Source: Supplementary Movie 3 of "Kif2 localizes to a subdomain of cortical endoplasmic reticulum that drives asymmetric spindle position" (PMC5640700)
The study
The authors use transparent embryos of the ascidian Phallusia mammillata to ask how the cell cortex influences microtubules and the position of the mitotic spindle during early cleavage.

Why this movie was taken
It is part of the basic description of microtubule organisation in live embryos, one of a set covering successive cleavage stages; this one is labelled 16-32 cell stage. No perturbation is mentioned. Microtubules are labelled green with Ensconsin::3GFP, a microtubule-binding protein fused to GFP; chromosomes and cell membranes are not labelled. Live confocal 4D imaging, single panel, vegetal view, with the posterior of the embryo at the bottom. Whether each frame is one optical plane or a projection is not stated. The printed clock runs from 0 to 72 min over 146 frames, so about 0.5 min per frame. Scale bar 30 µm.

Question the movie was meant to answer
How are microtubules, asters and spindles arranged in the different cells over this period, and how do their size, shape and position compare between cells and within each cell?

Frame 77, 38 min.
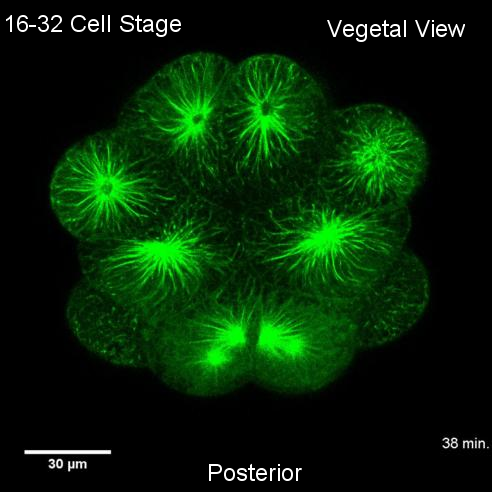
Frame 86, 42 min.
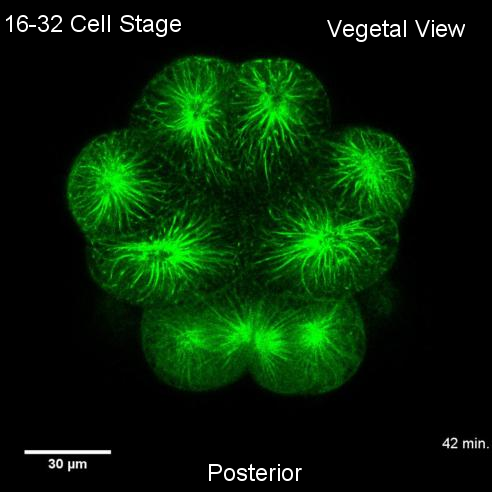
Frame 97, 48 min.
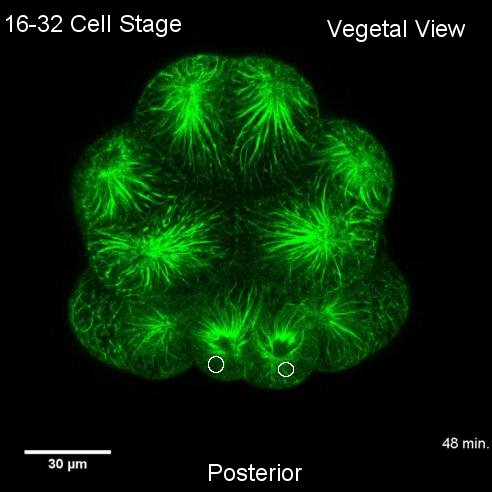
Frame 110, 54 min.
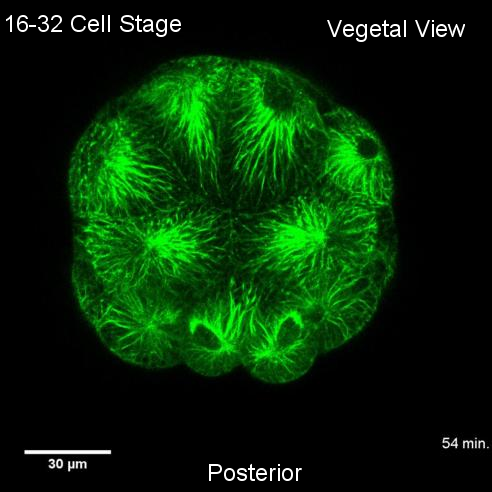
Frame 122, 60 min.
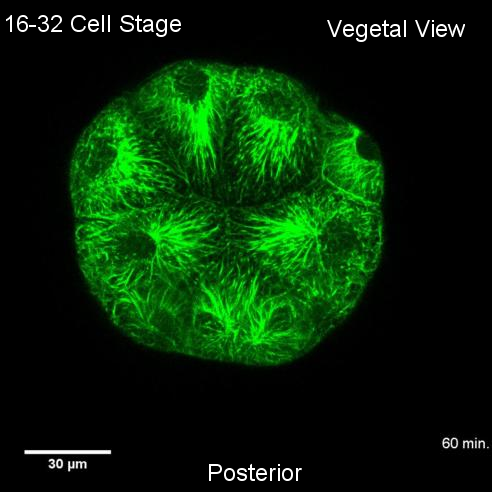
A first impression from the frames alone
A microtubule-poor posterior cortex is later reached by rays as a second organiser appears beside it. Seen: after B5.2 anaphase the circled posterior cortex is microtubule-poor, most clearly in one cell, while a bright cap sits anterior to the nucleus. From about 51 min the nucleus elongates and shifts, a second focus becomes prominent posteromedially, and rays reach that cortex by 54 min. Inference: local destabilisation may be switched off after mitosis, letting microtubules contact the CAB and draw one centrosome there. The loss and regain would form a cell-cycle-gated cycle. The re-forming nucleus blocking rays, or a shifted plane, could give the same view.

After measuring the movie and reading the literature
Probably ordinary aster regrowth after an unequal division
After the small posterior cells of a sea-squirt embryo are born, the star of microtubules beside each re-forming nucleus is probably the old spindle pole growing back, although this could be followed in only one of the two cells.

When the B5.2 pair of a Phallusia embryo divides, each small B6.3 daughter rebuilds a nucleus beside the spindle pole it inherited. The first reader saw a microtubule-poor circled cortex, a bright cap, and later a second organiser with rays reaching the cortex, and proposed that cortical destabilisation is switched off after mitosis.

What could not be tested comes first: this movie has one green reporter, one embryo, and no CAB, centriole, nuclear or membrane label, and continuity of the focus was traced in one cell of two.

The cap, elongating nucleus and posteromedial focus are seen in 2 of 2 cells. The circles label the cells, not the CAB; labelled CABs at this stage lie at the midline contact. The poor edge is a one-cell result. The left B6.3 edge had fewer filaments than its CAB-free sister at 9 of 9 sampled frames from 86 to 102, then reached about parity, as the first reader described. The right B6.3 edge exceeded its sister at 6 of 9 and had filaments by about 44 min, before the focus stood out. Mean intensity shows no deficit in either cell. Curved edges and changing plane limit all three measures.

The second organiser is probably not new. Followed backward in the right cell, it leads to the medial spindle pole, which dims, moves posteriorly and brightens again. In Movie 2, after the previous division, the pole aster stays in view while the nucleus opens between it and a cap, in two B5.2 cells and in two anterior cells without a CAB. So the layout does not require a CAB, at least in those cells. That the cap is midzone material is inferred from its position and from the B5.2 cells at the start of Movie 3.

The paper speaks against a Kif2-based version of the proposal. In the 16-cell cycle Kif2 was present at the CAB in 0 of 26 anaphase and 0 of 6 telophase embryos and returns in interphase, when microtubules are less abundant over the CAB. Some 8-cell telophase embryos, about 40% of 5, retained it, and another depolymeriser is untested.

Verdict: probably inherited-aster regrowth after telophase (about 0.65), with a one-cell edge deficit left unexplained. It is a low-interest case; 3D imaging of B6.3 against B6.4 with centriole and CAB markers would decide it. Figs 4 and 6 images and the peer-review file were not viewed.

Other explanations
1. Cortical destabilisation switched off after mitosis, letting microtubules reach the CAB and draw one centrosome (first reader). FOR: left B6.3 edge below its sister at 9 of 9 frames, then near parity. AGAINST: right B6.3 above its sister at 6 of 9 frames. Kif2, the known CAB depolymerase, has the opposite timing: in the 16-cell cycle scored present in 0 of 26 at anaphase and 0 of 6 at telophase, and present in interphase (Fig. 3b), though at the 8-cell stage about 40% of 5 telophase embryos kept it. Microtubules are less abundant over the interphase CAB (Fig. 5 and Movie 11). A different depolymeriser is untested. About 0.08.

2. Shifted plane alone. FOR: brightness and outline change. AGAINST: the layout repeats in Movie 2 with the nucleus in view. As sole cause about 0.12; as a contributor likely.

3. Nuclear shadowing. FOR: could explain the left edge. AGAINST: in the right cell filaments are at the edge with the nucleus in place. About 0.05.

4. Cap as one of two separated centrosomes. FOR: it tightens into a spot in Movie 2. AGAINST: the doubled focus in B5.2 lies at the other end of the nucleus. Untestable without a centriole marker. About 0.1.

5. Reporter effect: Ensconsin may bind less in mitosis (recalled lead, untested).

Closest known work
Nearest: PMC5640700 (source; opened): same embryos, reporter and CAB; Kif2 in the interphase CAB, lost in mitosis. Left as new: only the undescribed telophase-to-interphase layout of cap, nucleus and aster in newborn cells.
PMC8691831 (opened, passages): CAB and cell geometry position unequal divisions; passages concern spindles and 4-cell stages, not telophase regrowth.
PMC5830320 (opened, passages): CAB-like structure in Oikopleura; no matching sequence in the passages returned.
PMC4978527 (abstract only): a posterior membrane invagination associates with one centriole in ascidian epidermis in interphase; different tissue, stage and structure.
PMC7759381 (abstract only): post-anaphase aster movement in frog egg extract; general precedent.
Hibino et al. 1998, cited by PMC8691831, is a lead not available here.

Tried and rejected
A CAB-specific deficit from mean band intensity: not found in 2 of 2 B6.3 cells; from filament share: found in the left cell (9 of 9 frames), not the right (3 of 9). Angular profile around the nucleus: right posterior/anterior ratio stays 0.66-0.85 over frames 90-110 with no lasting switch; left goes 0.41, 0.55, 0.73 (frames 90-92), then down to 0.49 at 109, the reverse of a posterior gain, though its seed follows the nucleus imperfectly. Backward tracking of the left focus failed. No clear split of the posterior focus was seen to frame 146.

